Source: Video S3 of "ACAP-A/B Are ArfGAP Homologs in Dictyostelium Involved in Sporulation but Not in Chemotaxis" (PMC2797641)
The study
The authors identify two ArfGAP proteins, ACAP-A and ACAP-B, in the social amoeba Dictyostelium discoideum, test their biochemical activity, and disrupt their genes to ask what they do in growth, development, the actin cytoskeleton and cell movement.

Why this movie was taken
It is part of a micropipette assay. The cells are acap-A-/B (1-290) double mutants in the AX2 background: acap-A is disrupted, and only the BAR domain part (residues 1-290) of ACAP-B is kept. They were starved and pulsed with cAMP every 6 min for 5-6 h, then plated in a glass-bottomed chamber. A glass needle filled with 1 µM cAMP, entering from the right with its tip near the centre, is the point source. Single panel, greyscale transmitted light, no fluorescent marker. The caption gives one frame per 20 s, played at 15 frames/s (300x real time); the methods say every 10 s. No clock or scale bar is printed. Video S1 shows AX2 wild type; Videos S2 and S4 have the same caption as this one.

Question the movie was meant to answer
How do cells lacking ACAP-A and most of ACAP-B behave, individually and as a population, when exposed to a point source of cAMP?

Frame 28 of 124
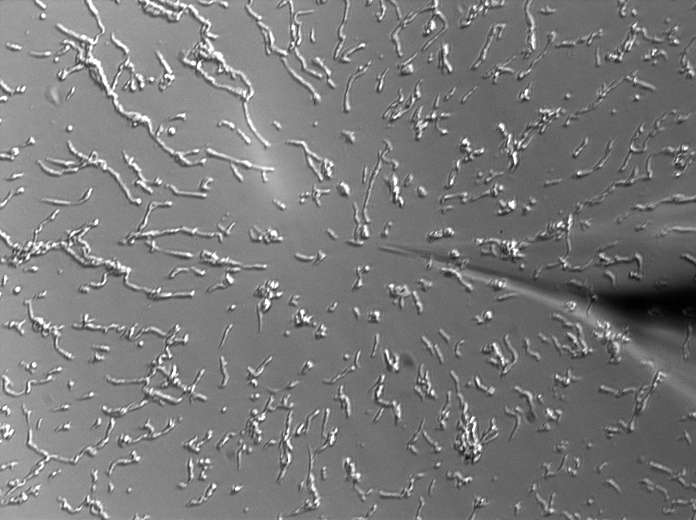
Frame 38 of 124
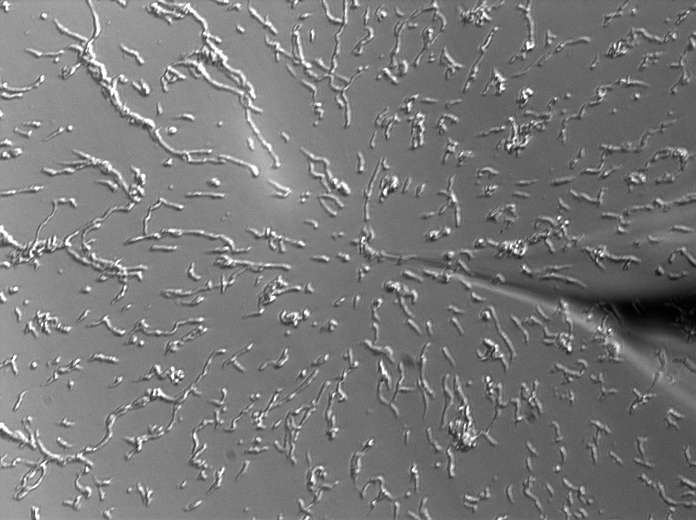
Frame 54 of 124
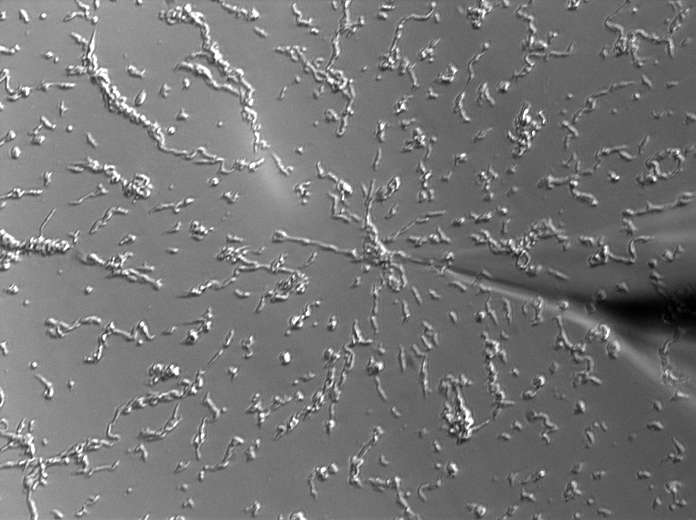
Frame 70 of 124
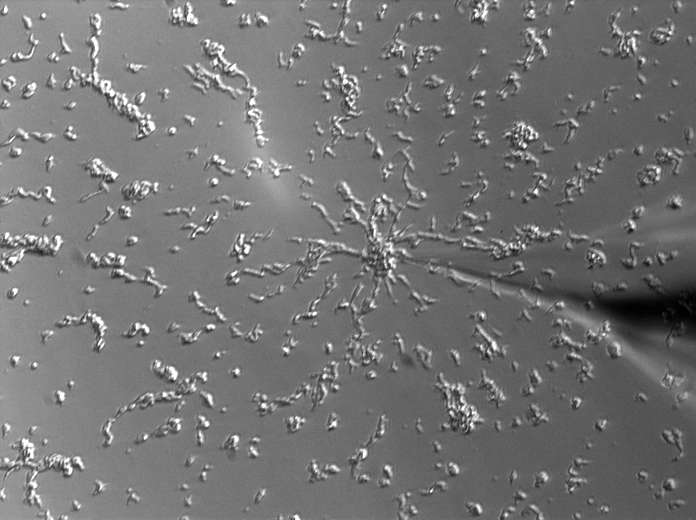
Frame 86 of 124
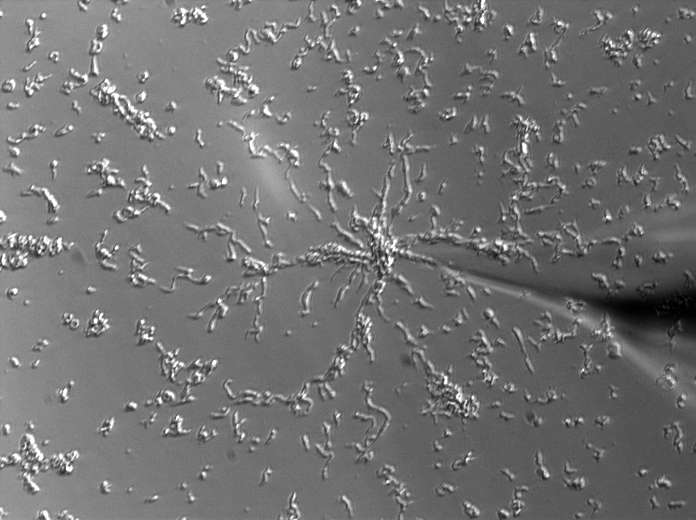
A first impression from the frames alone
The population's response comes in two phases: alignment, collapse, then a second, better-organised alignment. Seen: around frames 28-39 outlying cells are elongated and many lie along lines to the needle. By about frames 54-74 most are short or rounded, and by frame 86 they are active but randomly angled. By frames 109-118 they are elongated and aligned again. Established: starved cells adapt to steady cAMP and also relay it in pulses. Inference: the early phase may be needle-driven and the late phase relay-driven from the new centre, with a gap in which neither signal dominates. The cycle spans tens of frames, which looks slow for a single relayed wave at either stated interval. The earlier comparison found no such collapse in S1, S2 or S4, so it may belong to this run and is not evidence for an ACAP defect.

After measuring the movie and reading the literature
Amoebae stall, then restart from the centre
In one run the amoebae all crawled towards the needle, the outlying ones nearly stopped, and they then started again from the centre outwards; what stopped and restarted them was not measured.

What this movie cannot show comes first: neither needle output nor cAMP was imaged, so the causes of the stall and restart are untested, and the field-wide event is seen in one movie.

Starved Dictyostelium cells follow cAMP and also relay it, so a needle assay may begin with cells obeying the needle and end with cells obeying each other. Here there is a clear break between two periods of inward movement.

Seen. Beyond 260 px, inward speed falls from 0.93 to 0.14 px per frame and the heading index from 0.52 to 0.24, then they return to 1.30 and 0.51. Guidance is lost, not only shape; shape changes little that far out. Averaged round the tip, half-collapse falls at frames 37-47 in 16 of 16 rings beyond 80 px. By sector it is less tidy: 13 of 15 cells fit, two upper ones decline at frames 23-26, and only 3 of 5 sectors stop near-first. The restart is firmer: near, then middle, then far in 5 of 5 sectors, in order across 7 of 7 rings at 80-200 px, but in only 5 of 8 steps farther out. The second phase is faster, not better directed.

Is the restart relay? Fronts outrun cells, begin at the growing cluster, and two or more peaks appear at 9 of 11 radii. But only 7 of 12 intervals are 15-20 frames (range 11-34), and raw frame difference repeats at only 4 of 11 radii. At the caption's 20 s the common spacing is near the known 6 min; at the methods' 10 s it is half that. I put relay at about 60%. Renewed needle output is not excluded.

What stopped the cells? The needle shifts at frames 26-28 and cells cover its tip at 33-44. In S2 cells near the tip also stall when it is covered. Against this, cells gather at the tip in all 4 movies and only one shows a field-wide stall, and S1's needle shifted without one. Loss of the needle signal is about 45%. A relayed wave followed by refractory cells remains possible, since a brief speed peak precedes the stop.

The field-wide event is absent in 2 of 2 scorable other movies, S1 and S2; S4 has jumps and cannot be scored. It is not evidence for an ACAP defect.

The passages I read do not mention it, and Fig. 6D, the only figure of this field, shows just an early and a late frame. Centre-led waves are well known: PMC10027319 is the nearest paper I opened. Only the sequence within a needle run remains as new. A dye-filled needle, a cAMP reporter and ACA-null cells would decide it.

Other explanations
1. First phase also relay, followed by refractory cells (about 30%). For: a brief inward-speed peak at most radii at frames 34-40 just before the stop; upper-left cells active from the start; early decline in two upper sectors. Against: inward movement lasts over 35 frames, and the gap is longer than most later peak intervals.
2. Needle output recovered, or the operator changed pressure (about 30%). For: pressure is not recorded; a renewed diffusing source also gives a centre-first front. Against: no shaft shift detected after frame 28; more than one peak at 9 of 11 radii.
3. Adaptation to a steady source (about 10%). Against: S1 and the outer field of S2 keep moving inward.
4. ACAP defect (under 5%). Against: field-wide event absent from S2, same genotype; S4 not scorable.
5. Imaging artefact (under 5%). For: sharpness falls about 11% between frames 25 and 49, and brightness jumps at 27-28. Against: cells stay resolved, no splice or drift, and headings change as well as speed. A changed frame interval could alter speed but not heading or near-first order.
Causes of stall and restart are separate questions, so these do not sum to 100%.

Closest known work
PMC10027319 (opened, passages) is the nearest opened: spontaneous cAMP waves from a signalling centre grow more frequent and slower as cells become faster and more directional. Same: centre-led waves organising movement. Different: no needle, no interruption, cAMP reported directly. Left as new: only the sequence needle-led movement, field-wide stall, centre-first restart in one run. PMC4938087 (opened, passages): relay pulses and a refractory period of minutes, relevant to the gap; no needle. Not opened, abstract openings only: PMC10865387 (outward waves at about 6 min), PMC4272253 (directional movement suppressed when attractant falls), PMC3642071 (secreted versus imposed cAMP in a linear gradient). Six searches found no account of this sequence, in open-access titles and abstracts only.

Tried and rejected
Median aspect ratio of all objects: too noisy, streams merge. First flow run returned nothing, rerun at half size. First needle-shift script failed, rerun in a check. Lag search between annuli gave small lags dominated by broad trends; it neither supports nor measures a front. S4's spike at frames 41-45 is a jump, not migration. Flow at 60-120 px in this movie also falls 60% between frames 88 and 110 while the far field speeds up; crowding or wave passage, not resolved. Micrometre conversion dropped: scale and interval conflict. Not done, calls exhausted: permutation test of front order, whole-path cell tracking, jump-corrected S4. Not possible here: dye, cAMP reporter, ACA-null cells.

